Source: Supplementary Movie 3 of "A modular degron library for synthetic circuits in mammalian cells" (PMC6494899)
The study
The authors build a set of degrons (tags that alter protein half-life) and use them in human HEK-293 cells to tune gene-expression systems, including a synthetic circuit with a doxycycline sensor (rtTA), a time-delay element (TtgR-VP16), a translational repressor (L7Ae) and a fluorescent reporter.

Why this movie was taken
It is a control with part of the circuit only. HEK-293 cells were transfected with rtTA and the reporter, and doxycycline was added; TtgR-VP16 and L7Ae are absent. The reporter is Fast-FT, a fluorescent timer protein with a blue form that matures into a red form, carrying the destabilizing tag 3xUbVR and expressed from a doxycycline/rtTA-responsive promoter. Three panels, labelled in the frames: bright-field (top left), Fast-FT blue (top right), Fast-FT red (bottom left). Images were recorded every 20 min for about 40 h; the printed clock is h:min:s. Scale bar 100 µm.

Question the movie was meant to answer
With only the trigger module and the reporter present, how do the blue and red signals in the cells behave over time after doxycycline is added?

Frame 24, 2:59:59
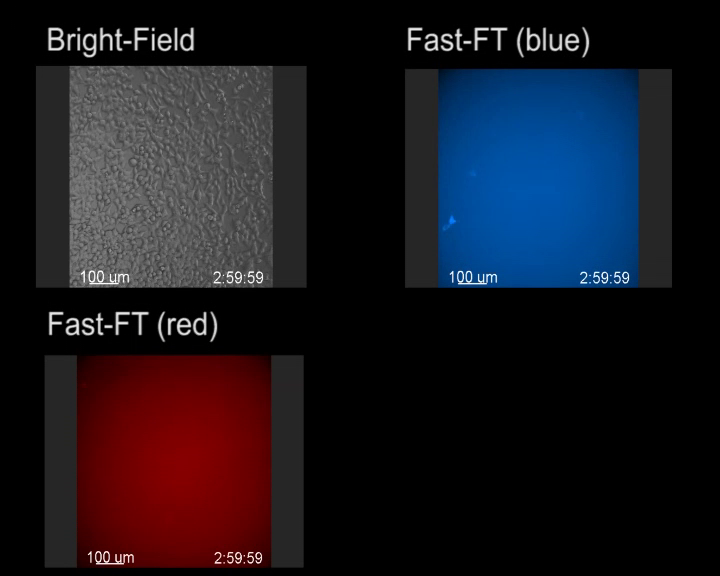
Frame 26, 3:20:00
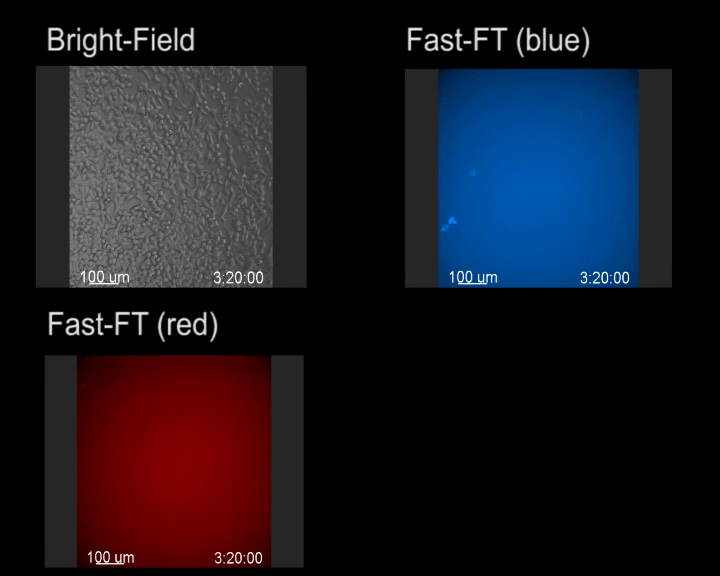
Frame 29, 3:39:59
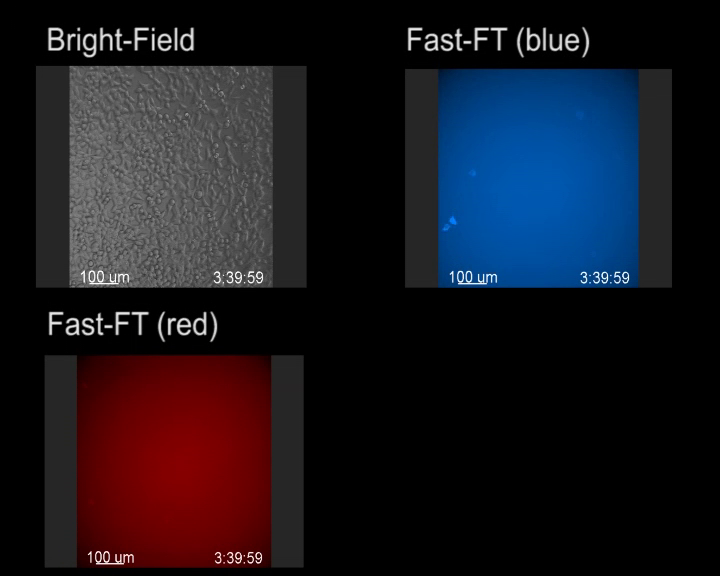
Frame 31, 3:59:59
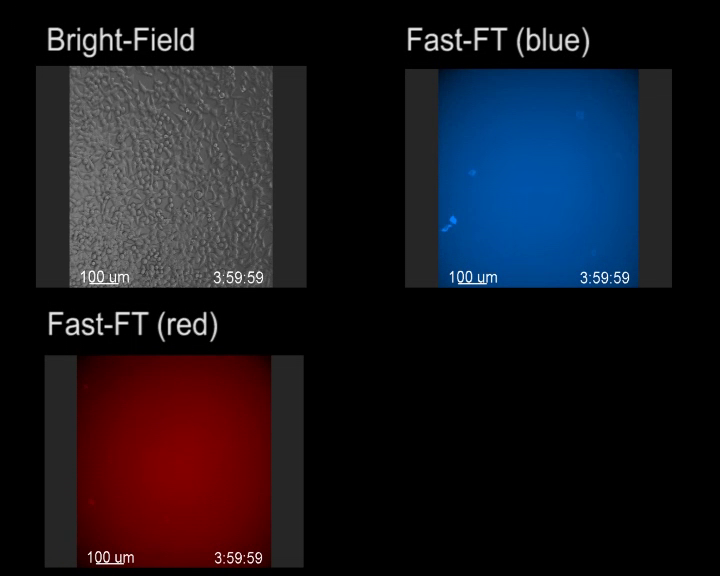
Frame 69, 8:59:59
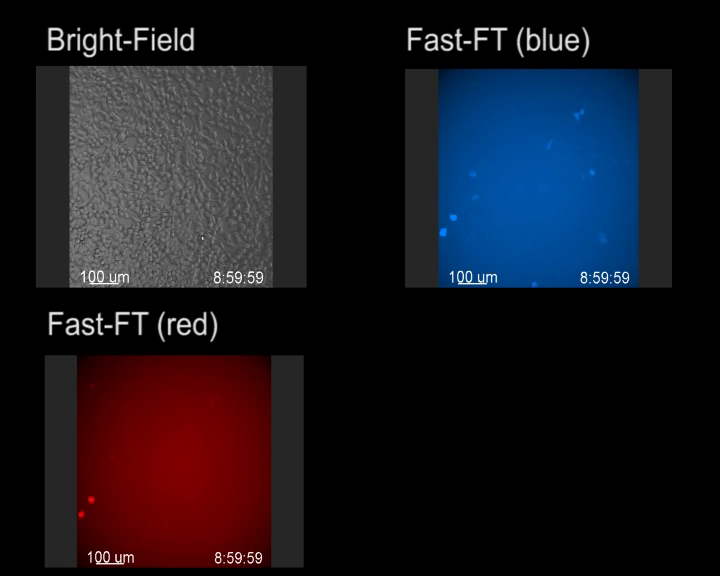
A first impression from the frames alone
An early cell gives a blue pulse of about 10 h without detectable red. Seen: this cell becomes blue at about 2:00, stays visible for hours, declines from about 8:40 and is below detection by about 12:00; no matching red was recorded. The leading cell showed red about 2 h 20 min after blue. Inference: in weak expressers 3xUbVR degradation may beat maturation, while strong expressers overload it and let red accumulate, so the red-to-blue ratio would depend nonlinearly on expression. The plain alternative is that red stayed below the bright background.

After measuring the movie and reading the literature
Brief blue cell does turn faintly red
An early, dim cell that seemed to glow blue for ten hours without turning red does turn faintly red about two hours after blue, but the red is almost hidden by the bright background.

The cell is real and its blue history is as described: it appears at 2:00, peaks near 7:00, declines from about 8:40 and is gone soon after 12:00. The second half of the observation fails. With the panels registered on bright cells, red at this position emerges at about 4:00, reaches 6.7 display units at 9:00 and fades with the blue. Of 572 positions without blue, only 5, belonging to two red-only objects, match its mean red over 7-11 h. The spot is visible in stretched crops. A delay of about 2 h and a later peak are what a maturing timer gives; Fast-FT's reported maturation half-time is 4 h. The reader missed the red because its background is about twenty times brighter.

The proposed cause, degradation outrunning maturation in dim cells and overload in bright ones, is untested. It needs an untagged reporter, proteasome inhibition or raw unsaturated images; none exists in these movies. The movie evidence is mixed and I state both sides. For a plain detection limit: in Movie 3 the blue exposure before red becomes detectable does not depend on brightness (17 tracks, rho 0.13, p 0.61). Against it: at equal later exposure this cell has less red than all 14 others in the movie, red per blue rises with blue across 39 tracks in three movies (rho 0.63), and 8 of 16 dim tracks never reach clear red while all 23 bright ones do. So dim cells with blue and no detectable red do exist, although the named cell is not one. Against overload: blue clips in bright cells, three Movie 4 cells dimmer than the target carry more red per accumulated blue, and one bright Movie 4 cell carries as little red at equal exposure.

The end of the pulse is too fast for the reported 5.4 h half-life of 3xUbVR on another protein; division, detachment or death is inferred, not seen.

The paper calls this control non-pulsatile and illustrates it with one sustained cell; this cell is an exception it does not discuss. Fig. 4c already shows a weak cell with blue and no visible red. Timer theory and competition among degron-tagged proteins, with UbVR tested, are published. I file the missing red as a detection-limit artefact, and leave the brightness trend as seen but unexplained.

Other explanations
(1) Degradation beats maturation in weak expressers while strong ones overload the 3xUbVR route: about 12%, untested. For: over 39 tracks in three movies red per blue rises with early blue (rho 0.63, p 1.5e-5; log-log slope 1.77 +- 0.25, n 33); 8 of 16 dim tracks never reach red 4. By movie: Movie 3 p 0.014, Movie 4 p 0.17, Movie 1 p 0.09. Against: the blue channel reaches 255 and blue contrast stops near 60-69, which inflates red/blue in bright cells; three Movie 4 cells dimmer than the target (peak blue 11-18 by 6 h) have more red per accumulated blue (0.11, 0.20, 0.24 against 0.05); a bright Movie 4 cell (166,67) has red only 2.8 at exposure 120, like the target. (2) Autofluorescence or debris: about 2%; dark at first, gradual rise, delayed red. (3) Blue bleed-through: about 2%; red peaks later. (4) Chance alignment with a static red object or neighbour: about 4%; two red-only objects exist, but this red rises and falls with the cell. Red flux after 12 h is contaminated by a neighbour.

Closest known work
Nearest: PMC11696530 (opened by passages): degron-tagged proteins, UbVR among those tested, compete for degradation in transiently transfected HEK293T and CHO cells. Same: overload of degron routes. Differs: two co-expressed reporters, flow cytometry, no timer, no time-lapse. PMC4725204 (opened): timer model; shorter half-life lowers the share of protein reaching the slow colour, and noise matters more when that colour is weak; tandem timers in zebrafish. PMC11807314 (opened): Fast-FT maturation half-time 4 h and need for thresholds in both colours; flow cytometry. PMC9963904 (opened): blue-to-red timers compared with FastFT. PMC9382460 (not opened): degradation queueing in bacteria. Left as new: only an untested trend of red per blue with brightness in display units.

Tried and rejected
A first all-cell run mixed new onsets with re-acquired cells and was replaced by clean-onset tracks. A check gave no output and was rerun in lighter form. A linear accumulation model with 5.4 h decay and a 2 h delay gave no single constant: red per accumulated blue at 6 h ran from 0.04 to 0.89 and rose with blue (rho 0.67, p 6e-5 all movies; Movie 3 alone rho 0.45, p 0.095). This speaks against a simple linear timer in display units, but blue clips and the half-life comes from another protein. Movie 4 cell (200,25) jumped to a neighbour in a check and its red value of 46 is disregarded. Counting pulses in the control was dropped because several tracks end through merging; cell (137,41) also faded by about 14 h.

